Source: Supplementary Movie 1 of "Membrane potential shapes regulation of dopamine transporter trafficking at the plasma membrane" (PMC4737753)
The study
The authors ask whether changes in membrane potential affect the dopamine transporter (DAT) at the cell surface. They use live imaging, surface biotinylation and electrophysiology in HEK cells and cultured mouse midbrain neurons.

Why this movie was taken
It belongs to the first experiments, in which HEK cells expressing human DAT tagged with yellow fluorescent protein (YFP-DAT) were bathed in a solution with 100 mM KCl, used to depolarize them. KCl replaced NaCl, keeping osmolarity constant. Imaging is live TIRF microscopy at 37 °C with a 60x objective; it lights only a layer about 70 nm deep at the glass, so the grey signal is YFP-DAT at or very near the basal membrane. One panel, one channel. In the matching figure, cells were imaged before KCl, during 5 min of KCl and during 5 min of washout; the movie probably follows this, but solution changes are not marked. Images were stored every 5-10 s; the exact interval for this file is not given. Playback is time-compressed. No clock or scale bar is visible in the first and last frames.

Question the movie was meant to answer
Does the YFP-DAT signal at the basal membrane change in amount or distribution when the bath solution is changed, and if so how, when and where?

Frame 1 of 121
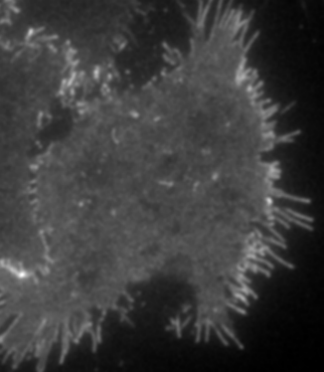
DAT is a plasma-membrane carrier that couples dopamine uptake to the inward movement of Na+ and Cl-. Transport carries net charge, so membrane voltage is known to influence its activity; this experiment asks whether voltage also affects where DAT resides. Surface DAT normally reflects a balance between endocytosis and return from endosomes, along with lateral diffusion in the membrane. Raising external K+ to 100 mM should shift the K+ equilibrium potential close to zero and depolarize these HEK cells, and washout tests whether any response reverses.

At the start, probably before KCl, the main cell is well spread and touches its neighbours, and YFP-DAT lies as a fairly even sheet across its basal membrane. Only a few spots and short rods stand out, so there is little clustering; these could be endocytic sites, vesicles near the surface or small membrane folds, which one frame cannot separate. Slender filopodia fringe the free edges, and many carry more signal than the sheet. Other work reports DAT enrichment in filopodia, but a thin tube also packs extra membrane into the TIRF layer. Similarly, the dim patches may be membrane lifted off the glass rather than membrane lacking DAT.

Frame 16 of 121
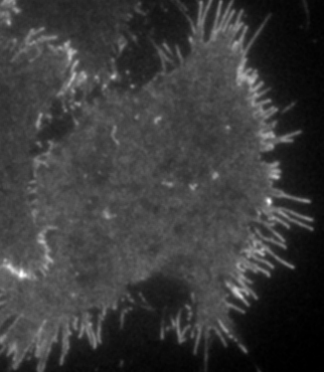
DAT's distribution at the basal membrane is essentially steady here: the sheet stays even, with no wave of new clusters and no clear loss of surface signal. Fifteen frames span roughly 75-150 s, so this is probably still the pre-KCl baseline, and it sets how much change occurs without any obvious response.

Within that steady state, individual spots behave differently. A curved rod in the cell's upper half keeps its place and shape throughout, longer than most single clathrin-coated pits last in other work, so it may be a stable membrane fold or tubule. A nearby bright spot fades after about frame 9, while another lower down becomes more distinct; either could be vesicle traffic or membrane shifting within the TIRF layer.

Filopodia turn over most visibly: several lengthen into the gaps between cells and from the lower corner, probably pushed by actin polymerization, carrying DAT with them, while many on the outer free edge hardly move. The crisper texture since frame 1 is mostly better focus, not DAT clustering.

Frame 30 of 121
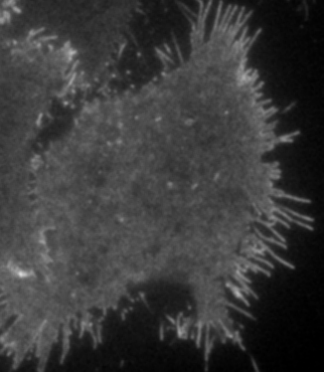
The two cells undergo a coordinated change in surface DAT, starting around frames 23-25. The basal sheet, which had slowly faded by about 6%, brightens by about 4% within a few frames, and the neighbour's by about 5%. At the same time filopodia and cell contacts begin to lose signal: the ratio of filopodia to sheet at the outer edge falls from about 1.4 to 1.26 by frame 30. Two cells changing together this fast suggests a change in the bath, so this is probably where KCl arrives, though nothing marks it. The basal membrane may settle closer to the glass, or DAT may spread out of filopodia and folds into the flat sheet. Isolated filopodia keep their apparent width, so defocus does not explain their dimming.

Discrete structures change in the same few frames. The long-lived curved rod breaks into spots and is gone by frame 25, and the bright spot on the outer margin fades sharply. Both fit folds flattening as the membrane is drawn smooth, though internalization or vertical movement is possible. A new spot appears in the upper centre at frame 25. At the lower-right extension the sheet fills in around filopodial bases, probably by spreading or closer adhesion, which need not mean DAT insertion.

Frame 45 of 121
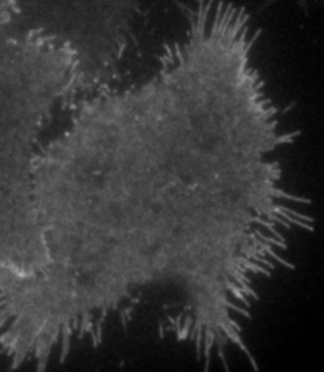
Filopodia lose much of their DAT signal over these fifteen frames while the flat sheet keeps most of its own. Isolated filopodia on the outer edge still stand, with unchanged apparent width, but carry about 73% of their starting fluorescence, down from about 90% at frame 30; the sheet drops only about 3% and the neighbour's holds steady. The neighbour's fringe and the lower-left contact fade too, so this is a shared, reversal-free trend rather than local turnover, and it fits a continuing response to KCl if that arrived near frame 24. DAT may be leaving curved membrane: other work finds that its filopodial enrichment depends on the outward-facing conformation (PMC5511133), which depolarization or the lowered Na+ could disfavour. Alternatively, swelling could raise tension and thin the tubes.

Small DAT-rich structures still turn over separately. The upper-centre spot is gone by frame 40, and a mid-cell spot peaks around frames 37-38, elongates and weakens. A compact round spot appears abruptly by frame 39 at the margin facing the gap to the left-hand neighbour and is dimming by frame 45, perhaps a vesicle near the membrane. A short rod appears further left by frame 45.

At the lower-right extension, DAT-bearing membrane crowds at filopodial bases around frames 34-36 and thins again by about frame 41, while filopodia lengthen there, probably driven by actin. At the lower-left contact, the ragged ridge narrows to a thin, weaker line.

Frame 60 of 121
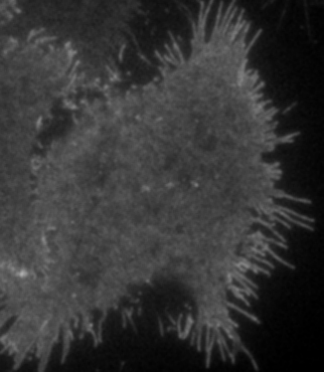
The shift of DAT contrast away from filopodia continues but slows. Isolated outer filopodia now carry about 63% of their starting fluorescence, against 73% at frame 45, and the ratio of filopodia to sheet at that edge falls from about 1.16 to 1.12. The sheet loses only about 4%, which bleaching could explain, and there is no cell-wide clustering. The filopodia have not retracted, so the tubes hold less DAT, or less membrane, within the lit layer. A slowing approach to a new level is what redistribution under continued KCl would look like, but the solution is not marked.

In the interior, faint mid-cell streaks resolve into separate short spots, three in a row by frame 57 and still there at frame 60. The two on the right lie where spots stood before the change began, so this is probably a recurrent site of folding or of endosomes near the membrane. The short rod further left disappears, and the round spot at the margin facing the left-hand gap is gone by about frame 52.

At the lower-right margin, a bright focus forms at filopodial bases by frame 48, lasts to about frame 57 and then weakens, probably transient membrane crowding. A filopodium just below lengthens, and others extend from the upper-left shoulder, so actin protrusion continues. At the lower-left contact, the thin line fades and breaks into fragments.

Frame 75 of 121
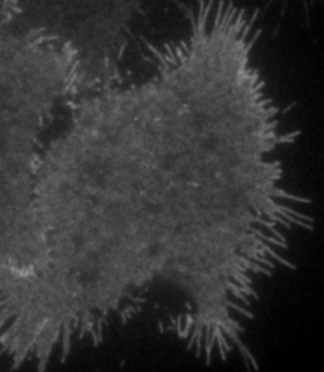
DAT reaches a new steady distribution. The sheet changes by under 2% and the neighbour's not at all, while filopodial signal levels off: its ratio to the sheet at the outer edge is about 1.10, against 1.4 before the change near frame 24. Filopodia and contacts therefore stand out little from the sheet, although the filopodia remain in place. This plateau suggests that DAT has largely equilibrated between curved and flat membrane, or that the membrane has settled into a new shape; neither requires net removal from the surface, and no clusters spread through the sheet.

The mid-cell row comes apart one spot at a time. The leftmost spot changes shape by frame 63, weakens, reappears as a small curved rod at frame 73 and is nearly gone by frame 75. The middle one fades by frame 75, while the right one persists as a short streak. Such shape changes suggest folds or tubules more than simple endocytic pits, though vesicle traffic remains possible. A small new cluster appears in the upper centre at frame 75.

On the upper-right margin, DAT-bearing membrane gathers slightly at filopodial bases around frames 67-70, probably through local crowding or closer contact with the glass. A filopodium on the upper-left shoulder lengthens, probably by actin polymerization, and the lower-left contact's ridge spreads into fine, finger-like projections.

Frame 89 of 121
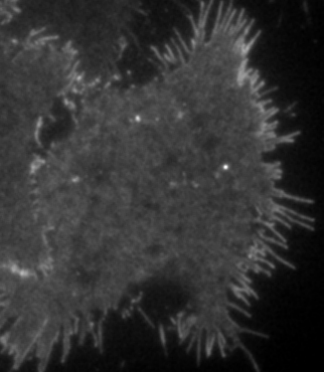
The redistribution reverses. From about frames 77-79, filopodia, cell contacts and the upper-right margin regain signal: the ratio of filopodia to sheet at the outer edge rises from about 1.08 to 1.30 by frame 89. Over the same frames the sheet falls by about 7% in both the main cell and its neighbour, faster than during the preceding plateau, so bleaching alone does not explain it. Filopodia brighten in absolute terms, which bleaching cannot do, and their width stays close to constant, so refocusing is not the main cause. The reversal begins about 53 frames after the first change; if that interval is the 5 min of KCl, frames are about 5.7 s apart and this is washout. That match is a guess, but it falls within the stated interval. DAT may be returning to curved membrane as the cells repolarize, or the basal membrane may be easing off the glass and refolding.

Two compact spots also appear. One, faint at frame 86, is bright and fixed toward the right side from frame 87; the other appears abruptly in the upper centre at frame 89, where a weaker spot sat earlier. They fit DAT-carrying vesicles or endosomes reaching the membrane, and neither has visibly spread into the sheet. The middle spot of the mid-cell row is back by frame 80, so that site recurs. At the upper-right margin, membrane condenses into a ridge, while a patch below it peaks around frames 82-84 and fades.

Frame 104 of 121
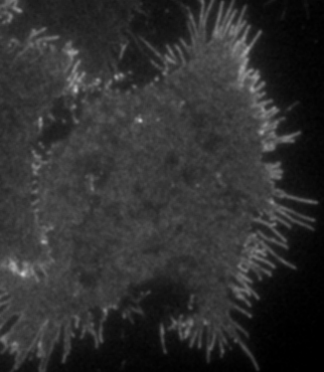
The sheet keeps losing signal while filopodia hold theirs, so DAT's contrast between curved and flat membrane returns to its starting level. The sheet dims by another 9% and the neighbour's by about 11%, yet outer filopodia stay near 72% of their initial fluorescence, bringing their ratio to the sheet to about 1.45. The dimming exceeds the fading in the opening frames and is not slowing, as bleaching alone should, and the cell's footprint does not shrink. Basal membrane lifting slightly from the glass, DAT moving back into curved membrane, or net internalization could each contribute; TIRF cannot separate them. If this is washout, the distribution recovers but the amount in the sheet does not.

The compact spots do not multiply. The right-hand spot stays fixed and bright through frame 92, dims at frame 93 and is gone by frame 95, with no visible halo. That fits a vesicle or endosome pausing near the membrane and moving inward, though fusion with fast lateral spread could fall between frames. A fainter structure beside it persists. The upper-centre spot lasts throughout, dimming and recovering, and by frame 101 is irregular, more like a tubule or several carriers than a single pit. The mid-cell row nearly disappears, while a short rod appears farther left by frame 104.

At the margins, the upper-right ridge loosens into separate projections, a long filopodium extends from the upper-left shoulder, and one at the lower-right corner shortens, or lifts off the glass.

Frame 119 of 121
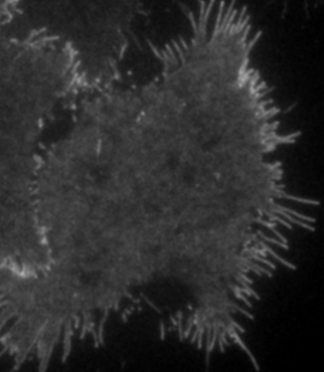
The basal sheet goes on dimming, by another 8% in the main cell and 5% in its neighbour, while outer filopodia stay level; their ratio to the sheet reaches about 1.54, slightly above the start. If this is late washout, DAT's edge contrast has fully recovered, but the sheet shows no recovery. The loss still proceeds steadily at about 0.6% per frame, so it is probably more than bleaching: continued membrane lifting or net internalization would both fit.

A few DAT-rich structures change shape and place. The long-lived upper-centre spot stays compact to about frame 109, stretches by frame 114 and resolves into two or more aligned spots by frames 117-119. This supports the tubule or multiple-carrier reading and could be a tubular endosome dividing, though a membrane fold breaking up would look similar. Farther left, the short rod gains a second arm by frame 107 and contracts to a spot by frame 111. A separate rod then appears above it and shifts steadily away through frame 119, perhaps a carrier moving along a microtubule. A small structure to the right of the upper-centre spot comes and goes independently.

At the upper-right margin, filopodial bases condense again into a ridge, probably through actin-driven crowding.

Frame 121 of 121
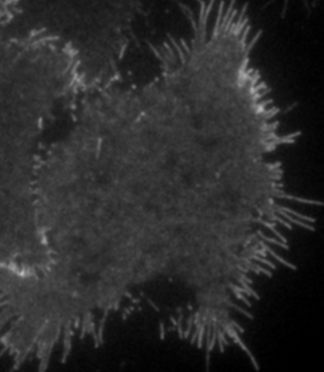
The movie ends with DAT still in a broad, even basal sheet, now about 31% dimmer than in its opening frames, and with filopodia and contacts standing out again. Two more frames, probably 10-20 s, are too short for substantial net trafficking, but small membrane structures still change. At the upper-left shoulder, a faint curved line crosses into the sheet at frame 119, lies closer to the filopodial bases at frame 120 and is gone by frame 121. This is probably a membrane fold or ruffle edge moving or flattening. The aligned upper-centre spots remain together, so a completed endosome division is not shown. The rod farther left barely moves, which fits a paused carrier but also a fold. The upper-right ridge stays bright as membrane crowds at a filopodial base lower along it.

Across the movie, DAT does not cluster through the sheet. Instead its contrast between filopodia and sheet falls from about frame 24, levels off, and returns from about frame 77, in two cells together. That fits a reversible response to KCl and washout, but membrane shape and voltage are not reported, so the cause remains open.

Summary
DAT is a surface carrier whose level reflects endocytosis, recycling and lateral diffusion. KCl should depolarize these cells, but solution changes are unmarked. The movie falls into three phases, shared by the main cell and its neighbour. To about frame 23, filopodia and contacts stand out (filopodia-to-sheet ratio about 1.4) and the sheet fades slowly. At frames 23-25 the sheet brightens by 4-5%, a curved rod and a marginal bright spot are lost, and filopodia begin to dim; isolated ones fall to about 60% of their starting fluorescence and the ratio levels off near 1.1. From about frames 77-79 filopodia and contacts brighten again while the sheet dims steadily, ending about 31% below its start in the main cell and 23% in the neighbour; the ratio reaches about 1.5. DAT-rich spots and rods come and go mostly out of step, probably folds or endosomal carriers, without cell-wide clustering. If the middle phase is the 5 min of KCl, frames are about 5.7 s apart and the movie lasts about 11 min.

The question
Yes for distribution. DAT contrast shifts from filopodia and contacts toward the flat sheet from about frame 24 and returns from about frame 77, as a reversible response to KCl and washout would. Defocus is unlikely, because isolated filopodia keep nearly the same width while their total signal falls and partly recovers. For amount, the answer is partial. The sheet rises slightly at onset and loses little in the middle phase. Its late fall, about 0.6% per frame, is faster than the 0.35% at the start, so bleaching alone does not explain it, but internalization and membrane lifting look alike here. The authors' neuron movie instead shows loss from the basal soma during KCl. Voltage is not measured, so the movie cannot show that it is the cause.

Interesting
1. Filopodia that hardly move still lose and partly regain DAT signal. Filopodial enrichment depends on the outward-facing conformation (PMC5511133), which depolarization, lower Na+ or K+ might disfavour; K+ favours the outward-closed form of a bacterial relative (PMC5052704). Swelling could instead raise tension, thin filopodia and flatten folds. High confidence in the change, low in either cause. Test with a membrane dye, a volume dye, DAT mutants that do not enrich in filopodia, and KCl with an impermeant anion or matched low Na+.

2. The sheet dims fastest after the filopodia begin to recover, when a simple reversal would only undo the small earlier rise. Delayed endocytosis or membrane lifting could do this. Moderate confidence that it exceeds bleaching. Test with a membrane reference dye, a bleaching control and a pH-sensitive extracellular DAT tag.

3. An upper-centre DAT-rich structure appears abruptly at frame 89, where a weaker spot sat earlier, and resolves into aligned spots by frame 117. It may be a tubular endosome near the membrane; a fold is possible. Low to moderate confidence. Test with retromer or Rab markers.

